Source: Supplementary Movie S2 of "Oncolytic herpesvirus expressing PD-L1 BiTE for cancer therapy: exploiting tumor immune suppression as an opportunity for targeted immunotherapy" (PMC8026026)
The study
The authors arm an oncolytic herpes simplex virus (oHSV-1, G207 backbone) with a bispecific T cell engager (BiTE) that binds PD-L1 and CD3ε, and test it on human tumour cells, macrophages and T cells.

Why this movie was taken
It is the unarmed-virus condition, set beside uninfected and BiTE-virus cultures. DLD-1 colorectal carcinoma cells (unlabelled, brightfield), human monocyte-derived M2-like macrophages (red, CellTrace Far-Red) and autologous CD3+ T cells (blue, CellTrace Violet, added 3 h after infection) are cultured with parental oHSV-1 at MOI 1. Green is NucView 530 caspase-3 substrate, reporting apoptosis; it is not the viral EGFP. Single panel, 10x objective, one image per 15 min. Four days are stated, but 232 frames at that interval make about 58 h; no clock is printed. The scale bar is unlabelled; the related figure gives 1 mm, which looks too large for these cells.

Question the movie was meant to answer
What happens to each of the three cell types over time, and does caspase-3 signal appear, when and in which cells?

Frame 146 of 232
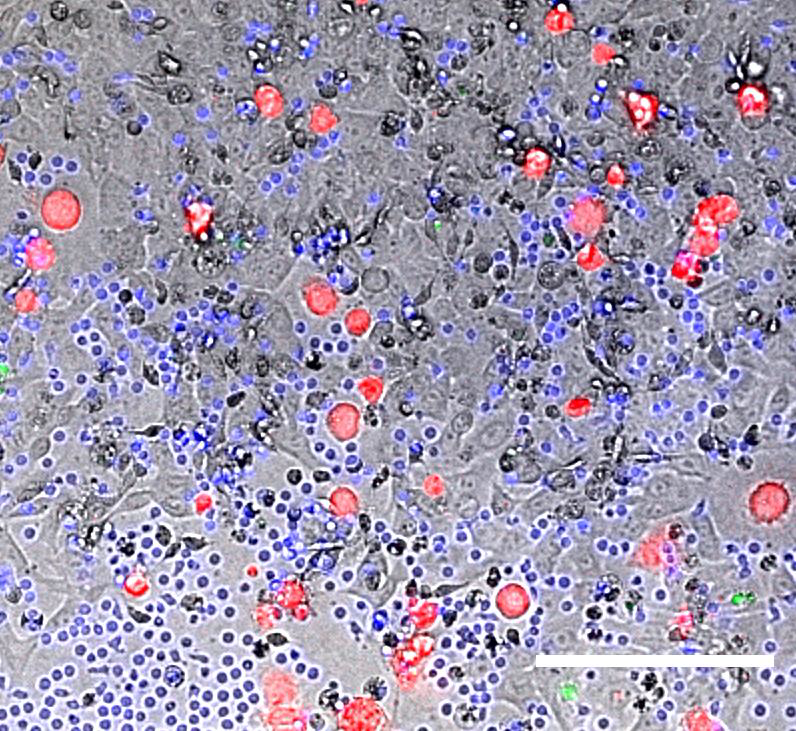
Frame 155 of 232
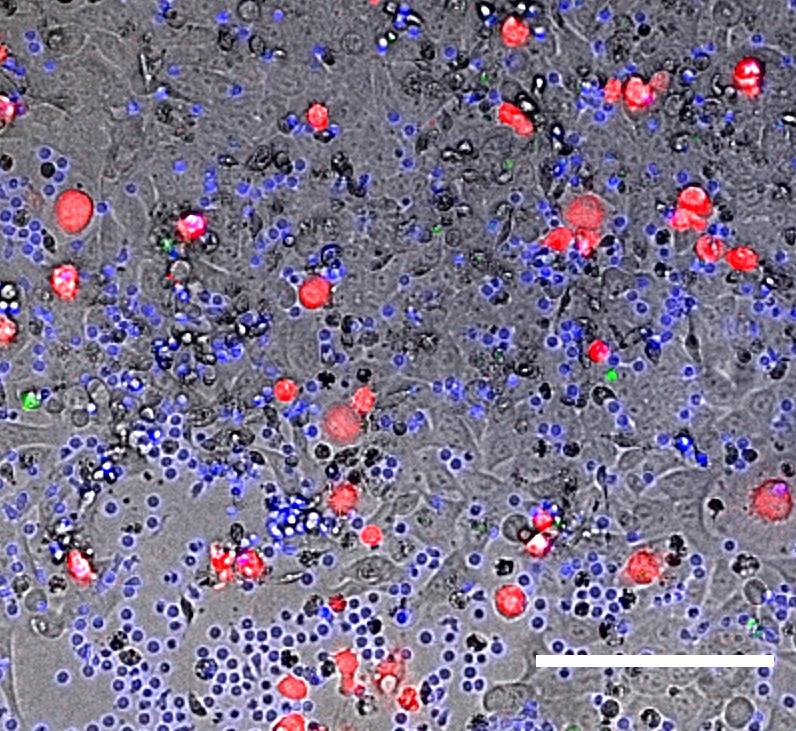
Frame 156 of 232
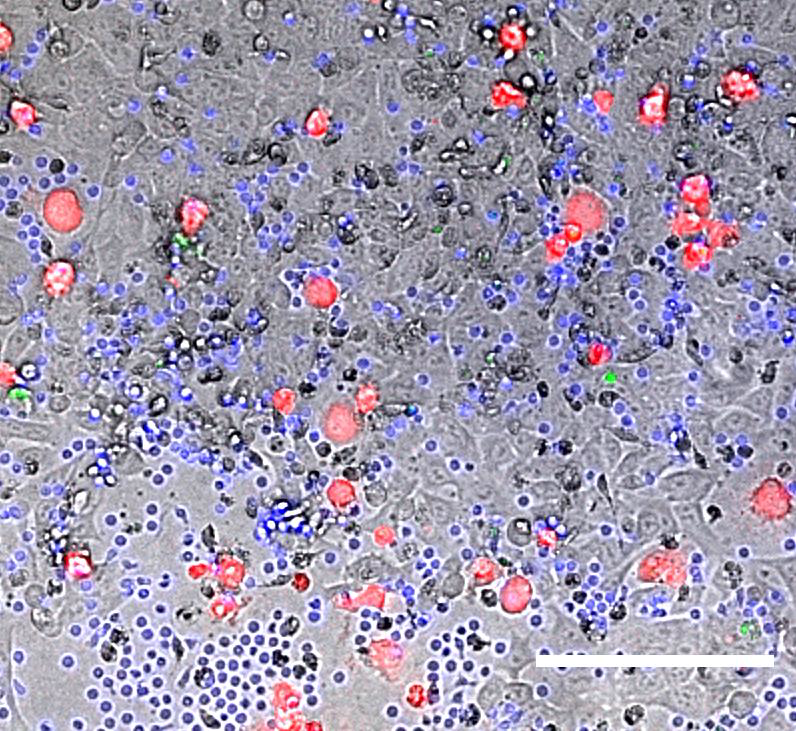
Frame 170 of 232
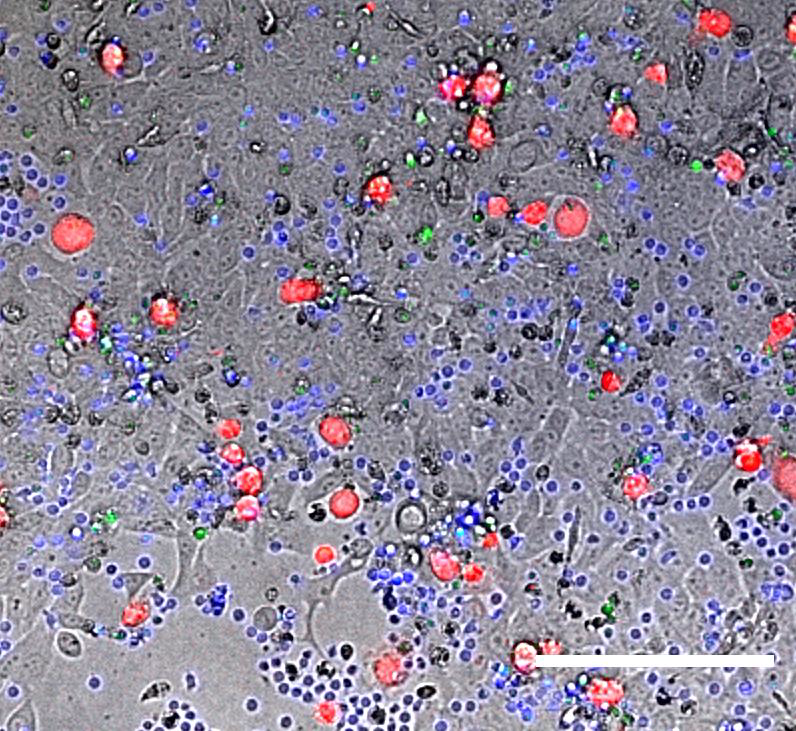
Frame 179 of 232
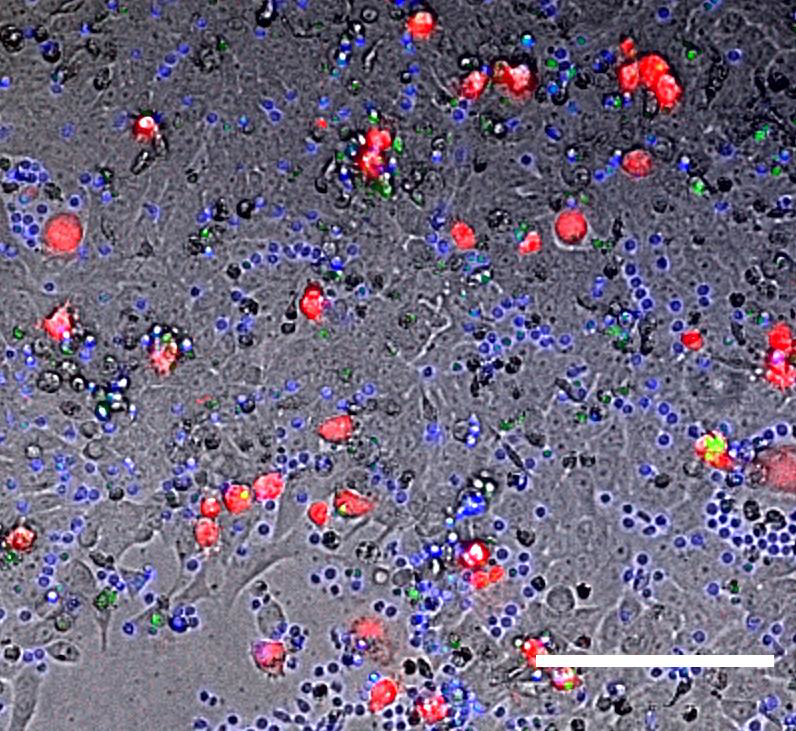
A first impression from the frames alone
Macrophages swarm into the T cell gap, then disperse and leave it largely bare. Seen: several macrophages approach and mass around T cells, dark bodies and NucView-positive fragments, most clearly at frame 166, and have separated by frame 170. The notes report that T cells in and around the gap fall from about 120 to 50. Established: phagocytes can swarm toward damage and dying cells. Inference: this may be a short, self-limiting collective clean-up started by a local death, but dragging of a sticky T cell clump or movement out of the plane would also empty the gap.

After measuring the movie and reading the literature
T cell patch mostly empties before macrophages mass
Three or four macrophages clump briefly with T cells and debris in a tumour-free gap, but most T cells had already left that spot, and similar short-lived macrophage clumps form throughout the same movie.

The tests that would show why the T cells left cannot be run here: single T cells cannot be followed at this interval, and overlay colour cannot establish uptake. What can be tested is the order of events and whether the macrophages behaved unusually.

The first reader proposed that macrophages swarmed into a T cell gap, cleaned up after a local death, and left it bare. The mass exists: three or four detected macrophages with T cells, dark bodies and NucView-positive specks, at frames 164-166, gone at 167. The gap also becomes bare, 281 detected T cells at frame 116 falling to 97 at 170.

The order is wrong. Of those 184 lost cells, 112 are gone by frame 156. At the site itself, counts fall from 49 at frame 143 to 18 at 160 and 3 at 162, and stay at 6-7 while the mass is there. All 18 dense, overlapping sites in the gap thin out, and those with the fewest macrophages lose most. That argues against macrophage clean-up, and also against my own earlier idea that macrophages raked the cells away.

The mass is not unusual. It is one of 14 independent transient masses of equal or greater score in frames 107-224. Its inward headings fall inside the null and are matched or exceeded by 30% of comparable masses. Its outward headings afterwards exceed the unselected null, yet 8.7% of comparable masses match them. Violet in gap macrophages does not rise.

Several measurements pull the other way. Gap loss is fastest at 156-164, as macrophage clustering peaks. One or two macrophages stand nearby as the last 15 cells leave the site. Across the field, T cell loss correlates weakly with macrophage number in two of four periods. A minor local contribution therefore remains possible.

I conclude that a gap-wide thinning of unknown cause and an ordinary, brief macrophage encounter overlapped in time. Some T cells moved to the neighbouring band; death is not favoured, since live CD3+ cells were not reduced by parental virus in Supplementary Figure 14B, a separate endpoint.

None of three other movies shows the sequence at sampled frames, but the uninfected one lacks such a gap. The paper's passages, Figure 6D and Supplementary Figures 13-15 do not report it. Transient aggregation by colliding cells is known (PMC3422298). Interest is low.

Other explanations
Probabilities of contributing; they overlap.
1. Self-limiting clean-up started by a local death (about 6%). For: NucView specks in the gap from 157 and in the mass; brief life; outward headings afterwards. Against: site largely empty first; convergence not above null; a green body next to the macrophages at 161-164 seems to move with them (one object, identity inferred); violet share of red area falls 0.113 (frame 160), 0.047 (166), 0.026 (170).
2. T cells gathered or raked by macrophages (about 30%). For: T cell rims on macrophage groups at 142-160; weak field-wide correlation at 156-172. Against: the emptiest gap sites had the fewest macrophages.
3. T cells moving by themselves to tumour and gap edges (about 35%). For: neighbouring band gains. Against: field count falls too; no single T cell can be tracked.
4. Death, lift-off, undercounting in clumps or dye loss (about 35%). For: field detections 713 to 313, frames 100-232. Against death: live CD3+ cells are about 1.6-fold untreated with parental virus in Supplementary Figure 14B, though at a separate endpoint.
5. Phagocytosis as main sink (about 8%). Against: no violet gain, but display saturates.
6. Stage jump or flow removing the mass (about 10%). The 7.7 px jump comes one frame after it is gone. A similar group at the left edge at 168-169 may be the same mass, but that needs about 160 px in a frame; not shown.

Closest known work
PMC3422298 (opened), nearest: migrating MDCK cells collide, adhere for about 4-10 h and separate, with aggregation depending on motility. Same: transient aggregates. Differs: epithelial cells, longer contacts, no T cells. Left as new: only that macrophages in this virus-treated co-culture do likewise, with T cells attached.
PMC6115886 (opened): human macrophage-lymphocyte clusters after influenza exposure, blocked by anti-ICAM-1. Same: macrophages and T cells cluster with a virus. Differs: virus, fixed-time samples, no emptied patch.
PMC7614509 (abstract only): non-migratory tingible body macrophages capture dead fragments.
PMC8648768 (search opening only): neutrophil swarm control, and macrophage cloaking as a cited reference.
Seven searches found no self-limiting macrophage swarm in an oncolytic HSV culture; not exhaustive.

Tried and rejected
My first version favoured raking by macrophages; the site test went against it and I lowered it. I also cited the denser mass at 132-136, (309,691), as leaving its T cells in place: 66 to 62 by frame 140, but 36 at 144, then 51 and 58, so that comparison is mixed and is dropped as support. Red-area density did not single out the mass. The heading test has only 25 steps (positive control +6 px/frame gave 8.65); weaker attraction could be missed, and the 157-163 window gave -2.94. About 89% of macrophage centres link under a 70 px cap, with ambiguity; splitting of large red objects adds false centres. Violet-in-red is an overlay measure, though it reaches 0.30-0.40 in both BiTE movies. Individual T cell tracking, infection status and phagocytosis cannot be tested in this movie.

